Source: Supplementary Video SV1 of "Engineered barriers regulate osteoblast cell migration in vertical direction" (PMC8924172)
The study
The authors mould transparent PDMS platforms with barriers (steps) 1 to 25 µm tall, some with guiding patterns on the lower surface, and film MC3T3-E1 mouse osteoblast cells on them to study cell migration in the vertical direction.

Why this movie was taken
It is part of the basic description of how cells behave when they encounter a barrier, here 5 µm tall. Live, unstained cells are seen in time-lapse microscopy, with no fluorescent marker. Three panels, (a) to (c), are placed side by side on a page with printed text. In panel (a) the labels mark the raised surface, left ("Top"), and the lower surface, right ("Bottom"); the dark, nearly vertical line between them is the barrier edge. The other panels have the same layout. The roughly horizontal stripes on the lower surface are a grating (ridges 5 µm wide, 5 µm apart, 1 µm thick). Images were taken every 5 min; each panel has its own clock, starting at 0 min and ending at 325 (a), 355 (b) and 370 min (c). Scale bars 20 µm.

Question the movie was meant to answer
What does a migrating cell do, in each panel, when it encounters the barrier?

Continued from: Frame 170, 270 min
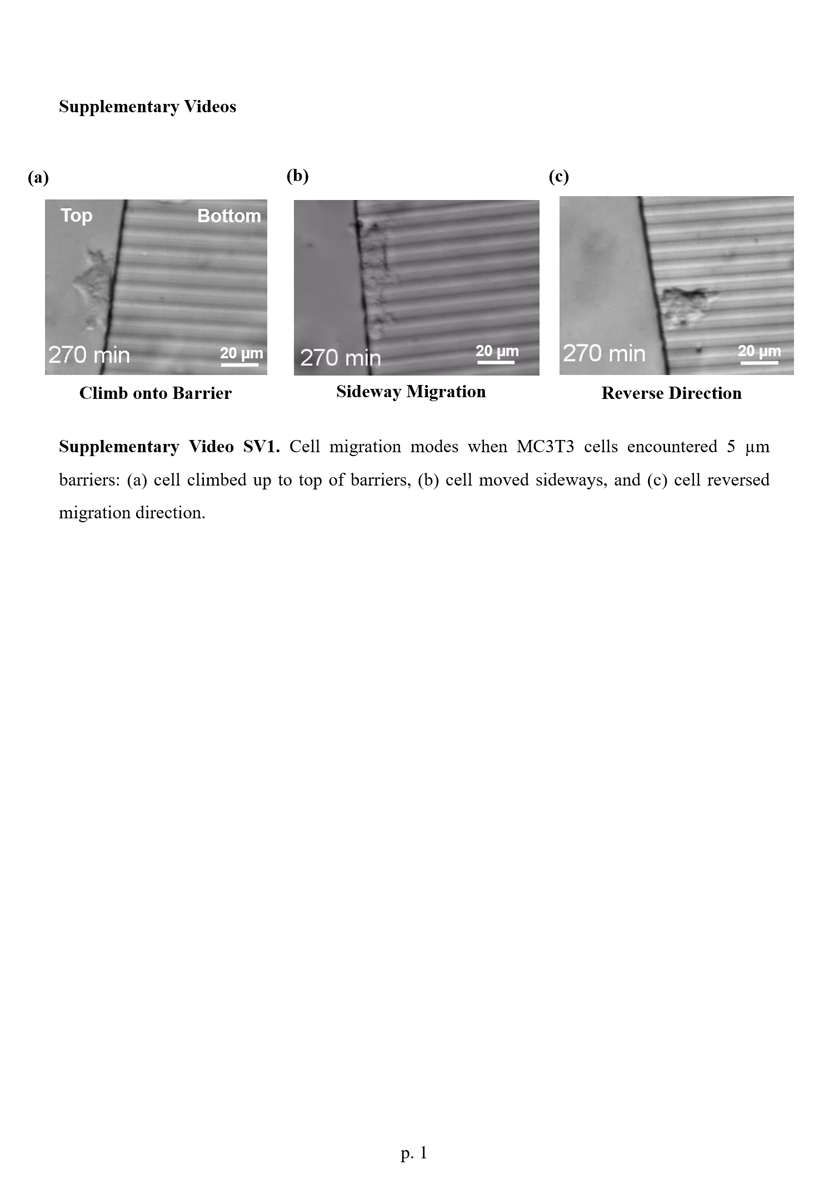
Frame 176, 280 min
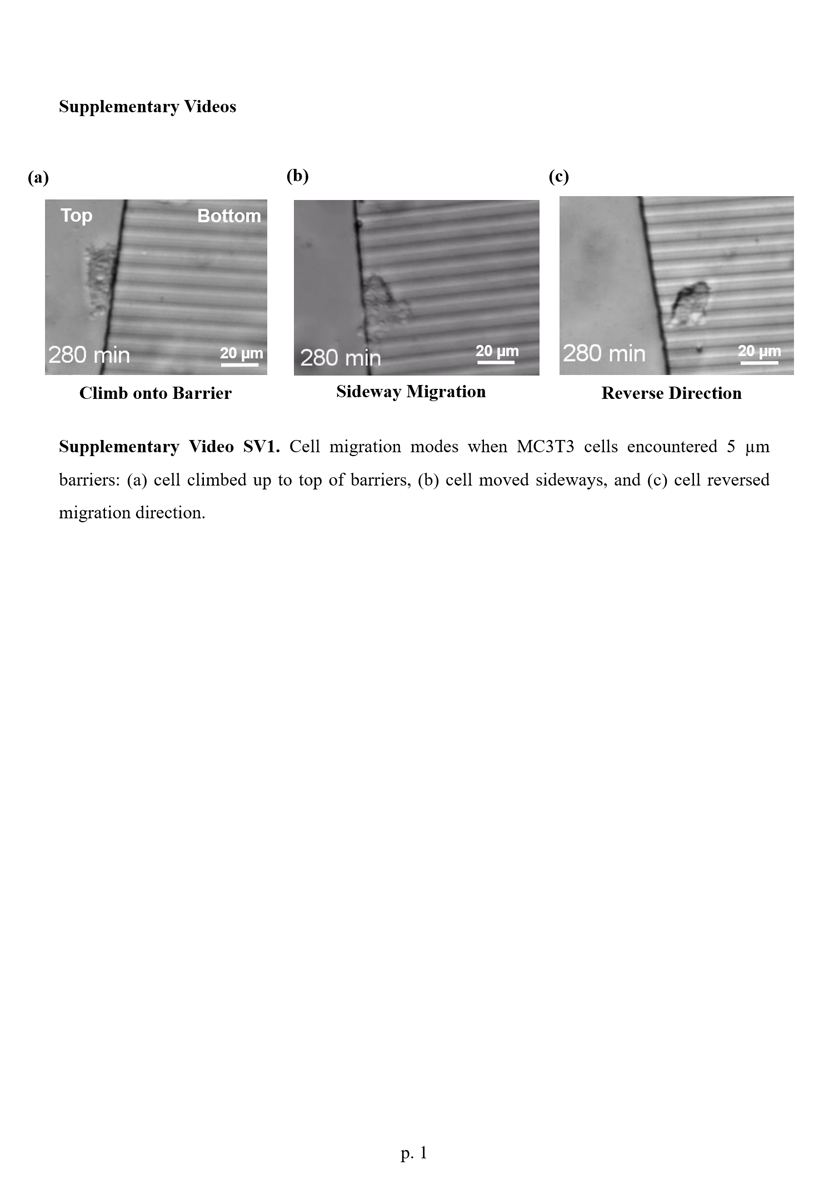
The cell in (b) hauls its rear along the wall, turning its creeping front into real sideways migration. Its trailing end, stretched along the base at 270 min, pulls in by about 20 µm within 5 min while the leading end holds. Myosin II probably broke the rear adhesions against the stronger front ones. The projection over the edge near its old trailing end disappears with that withdrawal, so it was probably a real but short-lived probe of the top. From 275 min a blunt lobe at the leading end overlaps the edge by about 5 µm, a second contact with the top. By 280 min the cell has respread to about 25 µm outward along the ridges.

The cell in (c) parts from the wall again. It stretches obliquely at 275 min, then contracts into a compact body about 6 µm or more from the step, without an outward front.

The cell in (a) withdraws its far corner by some 6 µm and settles as a band along the edge, still on top. It probably adheres best there, and may be aligning with the edge.

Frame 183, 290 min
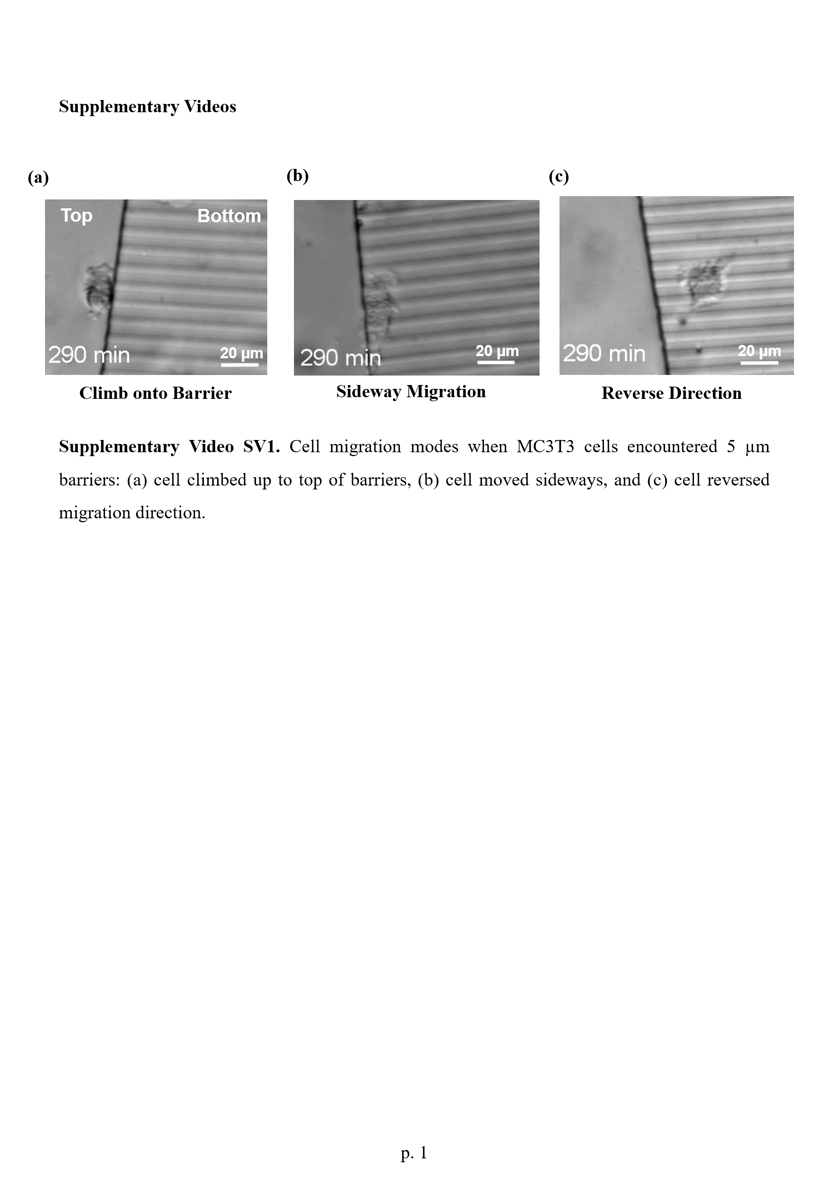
The cell in (c) gives its strongest sign yet of turning away. Between 280 and 290 min its body shifts roughly 13 µm, more along the wall than outward, and the gap to the step widens from about 6 to 14 µm. It stretches obliquely at 285 min while the end nearest the wall lets go. By 290 min it has flattened across several ridges, with a fine process pointing away from the barrier. Myosin II probably pulls the body toward newer ridge adhesions, but earlier retreats were undone, so this is not yet a lasting reversal.

The cell in (a) contracts on top from a band of about 35 µm to a refractile body roughly 25 µm long by 285 min, then grows ragged margins while still touching the edge. Its band was therefore no lasting alignment.

The cell in (b) keeps travelling along the wall. It withdraws its outer corner by about 7 µm and draws into a narrower band, while a thin leading process creeps 10 µm or more farther along the base by 290 min. The lobe over the edge lasts to 285 min and is nearly gone at 290 min. Adhesion is probably shifting again from the ridges and the edge to the base of the wall.

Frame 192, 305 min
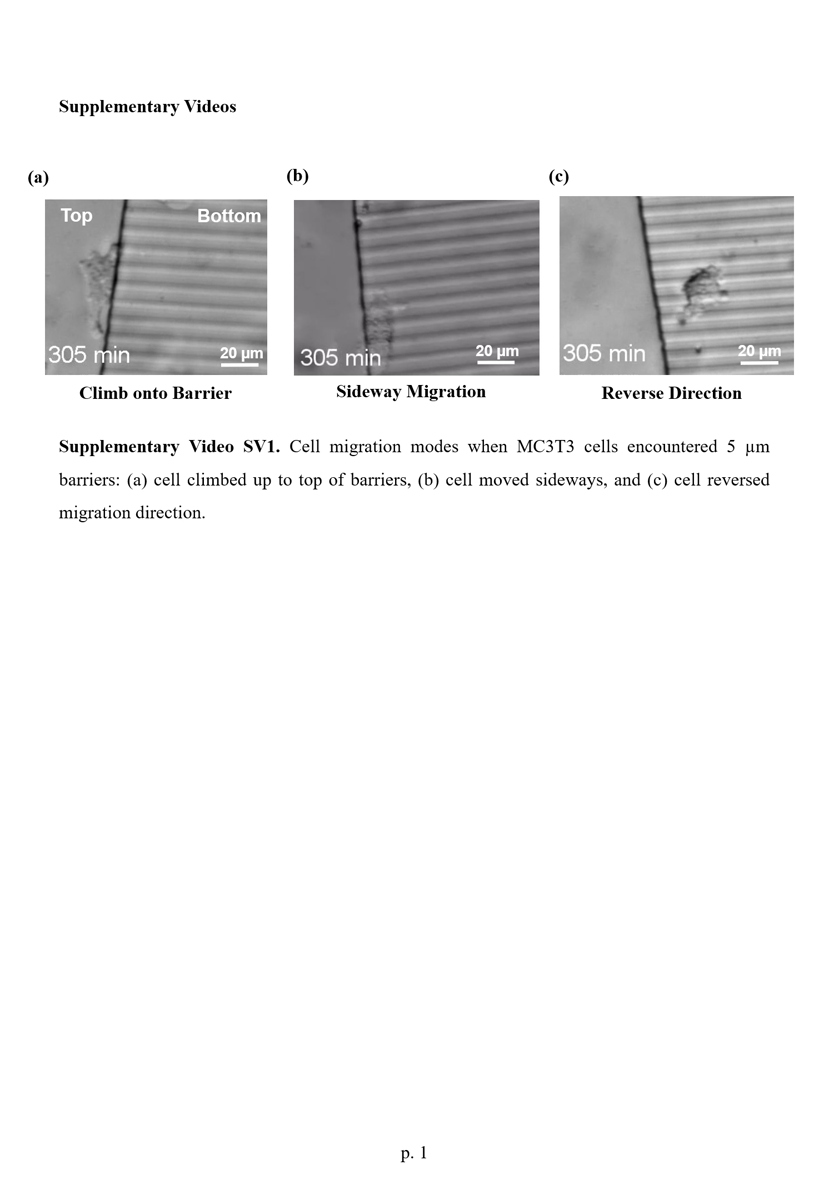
The cell in (b) continues along the wall and makes a brief try at the top. Its trailing end follows its leading end in the direction taken since 250 min, moving roughly 10 µm along the base by 305 min, while its front reaches the border of view from about 295 min. At 300 min a pointed process reaches about 10 µm past the edge, but it is gone by 305 min. It probably found too little adhesion there, while the wall-side hold kept the cell moving sideways.

The cell in (a) respreads on top, from a compact body to a thin sheet about 45 µm long along the edge, with one broad end and a tapered tail. It is probably rebuilding adhesions while still holding the edge.

The cell in (c) contracts into a thick body and withdraws its outward process. A short process remains toward the wall side and the gap stays near 14 µm, so the outward turn I saw at 290 min has stalled.

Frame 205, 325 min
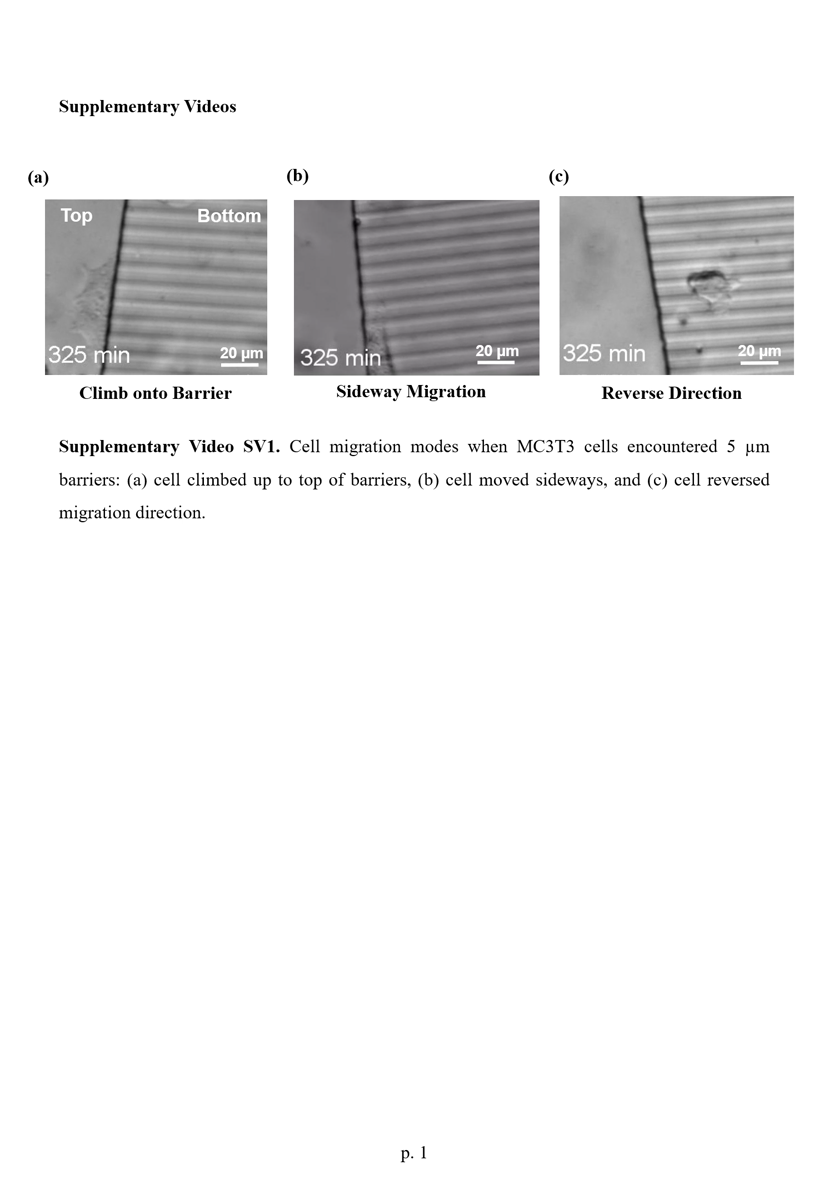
The cell in (b) carries its sideways migration to the edge of what we can follow. Its body shifts roughly 10-15 µm farther along the base of the wall and its leading part passes out of view, leaving a thin trailing end by 325 min. A short process still reaches out over the ridges at 315 min, but it does not redirect the cell. Wall-side adhesions probably keep renewing at the front while the rear is drawn out.

The cell in (c) withdraws its remaining wall-side process by 310 min, and its body drifts outward by a few micrometres, widening the gap to about 17-18 µm. It rounds at 320 min with a small outward projection, then broadens again. Losing its last hold toward the wall supports reversal more than my "stalled" reading did, though travel is slow.

The cell in (a), at the end of its recording, is still on top. It becomes thin and faint and still borders the edge along most of its length, but one corner slides about 10 µm along the edge while the other end spreads. It probably exchanges adhesions along the edge rather than leaving it. The climb has lasted, without clear travel onto the flat top.

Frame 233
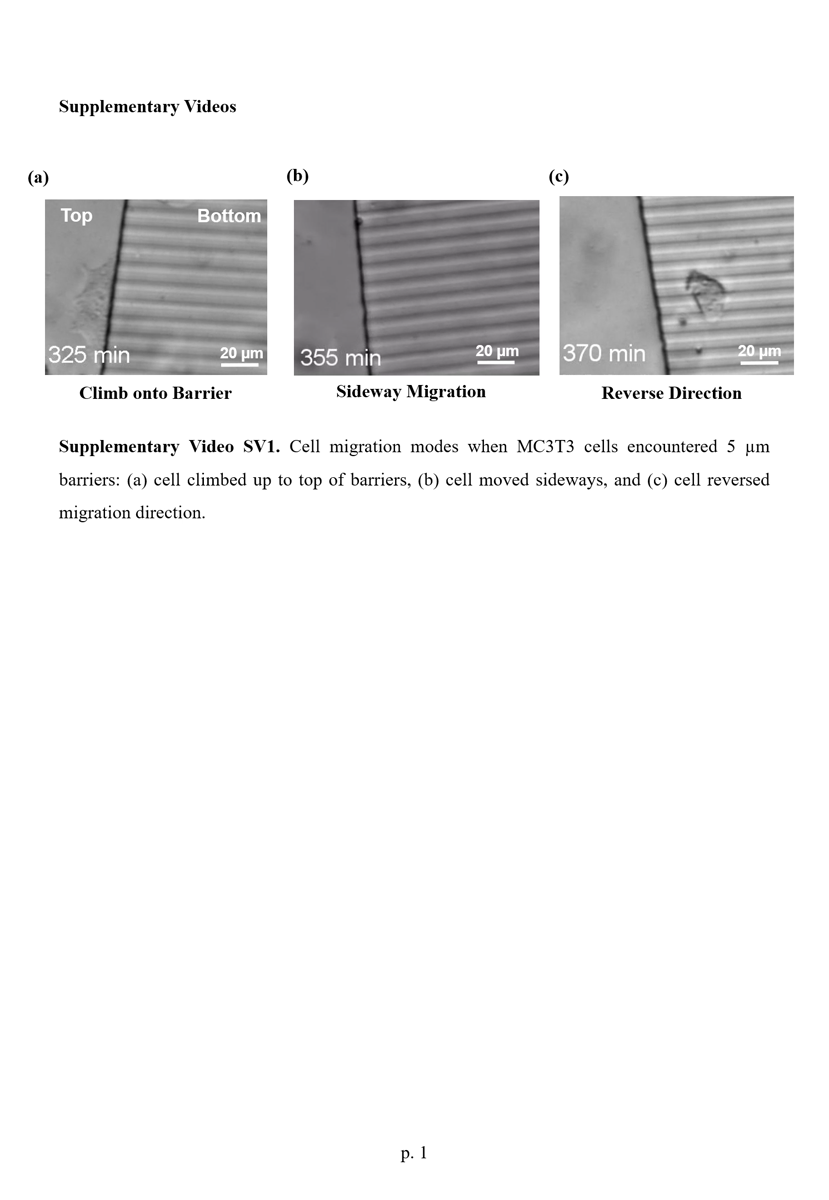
The cell in (b) completes its sideways exit: its thin trailing end shrinks along the base of the wall from 330 min and is gone from view by 350 min, without climbing. Its rear adhesions probably kept releasing as the hidden front pulled onward, so this cell followed the barrier rather than stopping at it.

The cell in (c) stays away from the wall but does not travel steadily outward. A process reaches back by 340 min, narrowing the gap from about 17 to 3 µm, and is withdrawn by 345 min as the cell spreads into a ragged sheet; another still points toward the wall at 355 min. By 360 min that side withdraws, and at 370 min the cell ends as an oblique, tapered body again about 17-18 µm off, having shifted only some 5 µm, mostly along the wall. Weak new adhesions probably yielded to myosin II. The printed reversal fits its repeated retreats, but sustained migration away is not shown.

The recording in (a) has ended, with that cell on top.

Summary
MC3T3-E1 cells crawl by extending protrusions, anchoring them, then contracting and releasing weaker attachments. Here all three cells alternated between thin, spread shapes and compact ones, often within 5-10 min. Adhesions, actin and myosin II were not labelled, so their roles are inferred from other work.

The cell in (a) touched the wall and backed off repeatedly until about 120 min, then held it from 130 min. A small, faint front showed on top from 150 min, drew in at 165-175 min and broadened from 180 min; the tail shortened by 195 min, and almost the whole cell was up by 215 min. It remained there, beside the edge, to 325 min.

The cell in (b) stayed against the wall, collapsed towards one end at 105 min and stayed partly out of view. From about 250 min it travelled the opposite way along the wall, its trailing end moving at roughly 0.8 µm/min after 275 min, and it was gone by 350 min. It put short-lived processes over the edge at 255-270, 275-285 and 300 min.

The cell in (c) reached the wall by 80 min and pushed processes over the edge at 135-150 min, but nothing clear was left on top by 155 min. It then repeatedly parted and returned, ending about 17-18 µm away.

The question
On meeting the 5 µm barrier, the cell in (a) climbs it, the cell in (b) moves along it, and the cell in (c) fails to cross and ends on the lower surface away from it. The movie answers this clearly for (a), shown by 150-220 min, and for (b), shown by 250-350 min, although (b) began at the wall, so its first encounter is missing. It answers only partly for (c): 80 min shows contact, 135-150 min the failed probe, and 370 min the separation, but returns at 270 and 340 min interrupt the retreat and no sustained outward migration follows. In other work cells on microgrooves also reverse at random positions (PMC4731054), so the barrier need not have caused this retreat. One cell per outcome cannot give frequencies or causes.

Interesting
1. All three cells got a process over the edge, but only (a) climbed. Its front kept some hold for about 30 min and then widened to 20 µm before the rear let go, whereas those in (b) and (c) were lost within about 20 min. Reaching the top may be easy at 5 µm, and crossing may require enough adhesion there before contraction begins. Confidence is low to moderate, with one success compared. Imaging labelled paxillin and actin in many cells, with and without mild myosin inhibition, would test it.

2. The cell in (b) reversed its direction along the wall after giving up its outer corner on the ridges near 250 min. The wall may set an axis of travel, even across ridges that align such cells elsewhere (PMC7672072), while adhesion turnover sets the direction. The reversal is clear; the cause is a guess. Tracking Rac activity and adhesions on walls with and without the grating could separate the two influences.

3. The cell in (a) lingered near the edge for about 110 min after climbing. It may sense the edge's curvature, or merely lack guidance on the flat top. Confidence is low. Comparing residence times at sharp edges, rounded edges and far from any edge would tell.

